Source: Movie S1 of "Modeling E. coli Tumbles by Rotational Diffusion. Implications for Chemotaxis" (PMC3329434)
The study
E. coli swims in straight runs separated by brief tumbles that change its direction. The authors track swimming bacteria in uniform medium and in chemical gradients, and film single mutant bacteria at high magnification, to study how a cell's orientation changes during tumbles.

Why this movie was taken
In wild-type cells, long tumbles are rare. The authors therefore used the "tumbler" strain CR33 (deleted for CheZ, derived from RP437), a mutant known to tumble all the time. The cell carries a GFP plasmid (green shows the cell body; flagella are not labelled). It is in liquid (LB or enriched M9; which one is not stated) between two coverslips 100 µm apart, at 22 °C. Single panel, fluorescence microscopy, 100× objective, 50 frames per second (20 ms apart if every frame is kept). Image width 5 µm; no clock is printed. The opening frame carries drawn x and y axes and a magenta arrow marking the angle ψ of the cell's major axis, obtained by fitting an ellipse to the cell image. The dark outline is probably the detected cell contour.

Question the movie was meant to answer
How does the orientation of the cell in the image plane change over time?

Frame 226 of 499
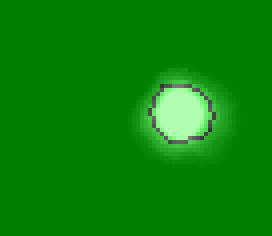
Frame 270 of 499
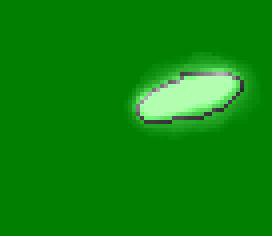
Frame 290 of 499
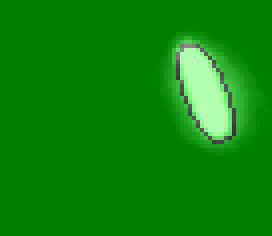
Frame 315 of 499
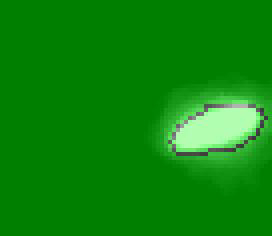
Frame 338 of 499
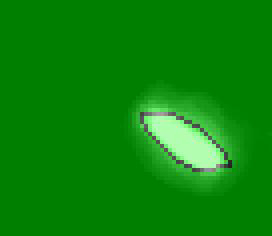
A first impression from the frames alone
The tumbling cell seems to creep in a tight loop with one pole leading, instead of its centre diffusing at random. Seen (coarse reading of outline centres on the contact sheets): from frame 242 to 338 the centre goes up, right, down, then back left, a clockwise loop about 0.7-0.9 µm across, while the body turns clockwise once. Relative to the followed body axis, the steps between sampled frames point about 185, 203, 198, 285, 228, 208, 187 and 228 degrees, so they cluster toward one pole for a revolution; the 342-356 step also fits (about 203). In the first, counterclockwise turn the centre curves counterclockwise, and all eight sampled steps have a positive component toward one pole. The third turn does not show this (frames 402-499, mixed directions). Speed is about 1.3 µm/s along the sampled path, inflated by diffusion. The notes judged each displacement as within diffusion, which is true of its size but does not test its direction in the body frame. Inference: the mostly cancelling flagella may leave a small body-fixed thrust as well as a torque, making the tumble a very tight circular or helical swim. Alternative: the body pivots about a point beside its flank, such as a stuck lateral flagellum; the loop regions shift by roughly 1 µm between turns, which argues against one rigid fixed tether. The pattern was found after the fact in one cell.

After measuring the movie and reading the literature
One tumbling bacterium swam in a tight loop
In one E. coli cell of a strain thought to tumble on the spot, the body crept towards one of its own ends during two of three long turns, so that in the clearest case its centre traced a loop under one micrometre across.

This is one cell in one movie, and its flagella are not visible, so the cause of what follows is untested. What can be tested is whether the centre of a tumbling E. coli moves at random or in a direction fixed to its own body. In 2 of 3 long turns it was body-fixed: one strongly, one less securely, and the third not significantly.

I tracked centre and long axis in all 499 frames by three measures, which gave the same path. In frames 236-356 the body turns once clockwise while the centre draws a loop about 0.8 µm across. Net lab drift is 0.18 µm/s, but in the body's frame the cell drifts at 1.15 µm/s, mainly towards one end, for 2.7 µm. All four quarters agree. Reading the same steps with mirrored body angles removes the drift, and allowing for choosing the best stretch gives p 0.0007-0.009. Persistent walks unlinked to the body also fail to reproduce it. The first turn, 91-178, shows similar drift after a quiet first quarter, but its p rises to 0.031 under the strictest surrogate. The third, 376-499, does not clearly show it, although a 1 µm/s drift would have been detected.

Centre-finding bias is too small, and flow would not turn with the body. The serious rival is a pivot beside the flank. In 236-356 a constant body-fixed velocity fits better at every lag (thrust preferred in 92-96% of bootstraps), but the other two turns do not separate the models (52-67%). The authors filmed near mid-chamber, which argues against glass but not against a loose tether. I infer, at about 0.65, that partly cancelling flagella leave a small oblique thrust. The third turn, equally fast but with no clear drift, shows that turning and drifting need not go together.

The paper states that these mutants have 'basically no translational velocity' and plots only angle, in Fig. 5; Figs 3 and 4 do not show this experiment. The nearest result I opened is a simulation in which poorly bundled peritrichous cells follow helical-like paths with inclined propulsion (PMC7940165). What is left as new is a body-frame measurement in one constantly tumbling cell; one relevant paper could not be opened.

I claim nothing about CR33 or tumbles in general. The absolute scale, hence speed, is also uncertain. The body-frame test on the authors' 20 tumblers and on motor-dead cells would decide.

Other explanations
1. Pivot about a point beside the flank (loose tether, debris): circle fit R2 0.86, 0.43, 0.27 in turns 236-356, 91-178, 376-499. Disfavoured in 236-356, not excluded in the other two; mid-chamber filming argues against glass. About 0.2.
2. Chance alignment of a diffusing or persistently drifting centre, picked afterwards: p 0.0007-0.009 after window correction, at most 0.00075 against persistent walks for the chosen turn (that figure is not window-corrected). About 0.07.
3. Centre-finding bias: halo-core offset under 0.01 µm in 236-356 (up to 0.03 in 30-frame windows) against a 0.75-0.9 µm loop. Rejected.
4. Flow or stage drift: fixed in the lab frame; lab drift 0.18 µm/s and mirrored angles abolish the signal in 236-356. Rejected for that turn.
5. Circling along glass: disfavoured by mid-chamber filming and by the sub-micrometre loop; height not measured in the movie.

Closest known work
Nearest: PMC7940165 (opened at passages). Simulated peritrichous, non-tumbling cells without a clear bundle move on helical-like paths, with propulsion inclined on average 42 deg to the body. Same: poor bundling, oblique thrust, helical path. Differs: simulation, longer B. subtilis-like cells. Left as new: a measured body-frame drift in one constantly tumbling E. coli.
PMC7522084 (opened at passages): E. coli with right-handed filaments swims backwards under CW rotation, or wobbles when it has many filaments. Different strain, faster and directed.
PMC8291660 (opened at passages): hydrodynamic model of tumbles, described as 'erratic motion in place'; no tight loop in passages read.
PMC12173490 (opened at passages): simulated run-and-tumble; no such loop in passages read.
PMC3917375 and PMC4938119, opened at passages: flagellar states in trapped cells; wobble in swimming cells. No body-frame tumble drift in passages read.
PMC2800969 could not be opened: an unchecked lead.

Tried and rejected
First contour fill discarded. Pole identity could not be carried through end-on views (about frames 85, 183, 226, 362), and halo asymmetry was too small to help, so whether the same pole leads in both turns is unknown. Regression of velocity on turning rate in 236-356 was not significant (parallel p 0.23, perpendicular p 0.90). My first single AIC comparison overstated the thrust advantage for the first turn; repeated over lags and offsets it vanishes.
Timing: Fig. 5B traces last at most about 3.4 s and the movie 10 s at 50 fps, but cos psi of 0.43 at 0.4 s is near the M9 curve, so 50 fps was kept.
Scale: short-lag D of about 0.05-0.08 µm2/s looks low for a free E. coli (established knowledge); the stated 5 µm width implies about 74 nm native pixels. Absolute speed may be off; directions and p values are unaffected.
Not possible here: other cells, motor-dead mutants, labelled filaments, height from glass.

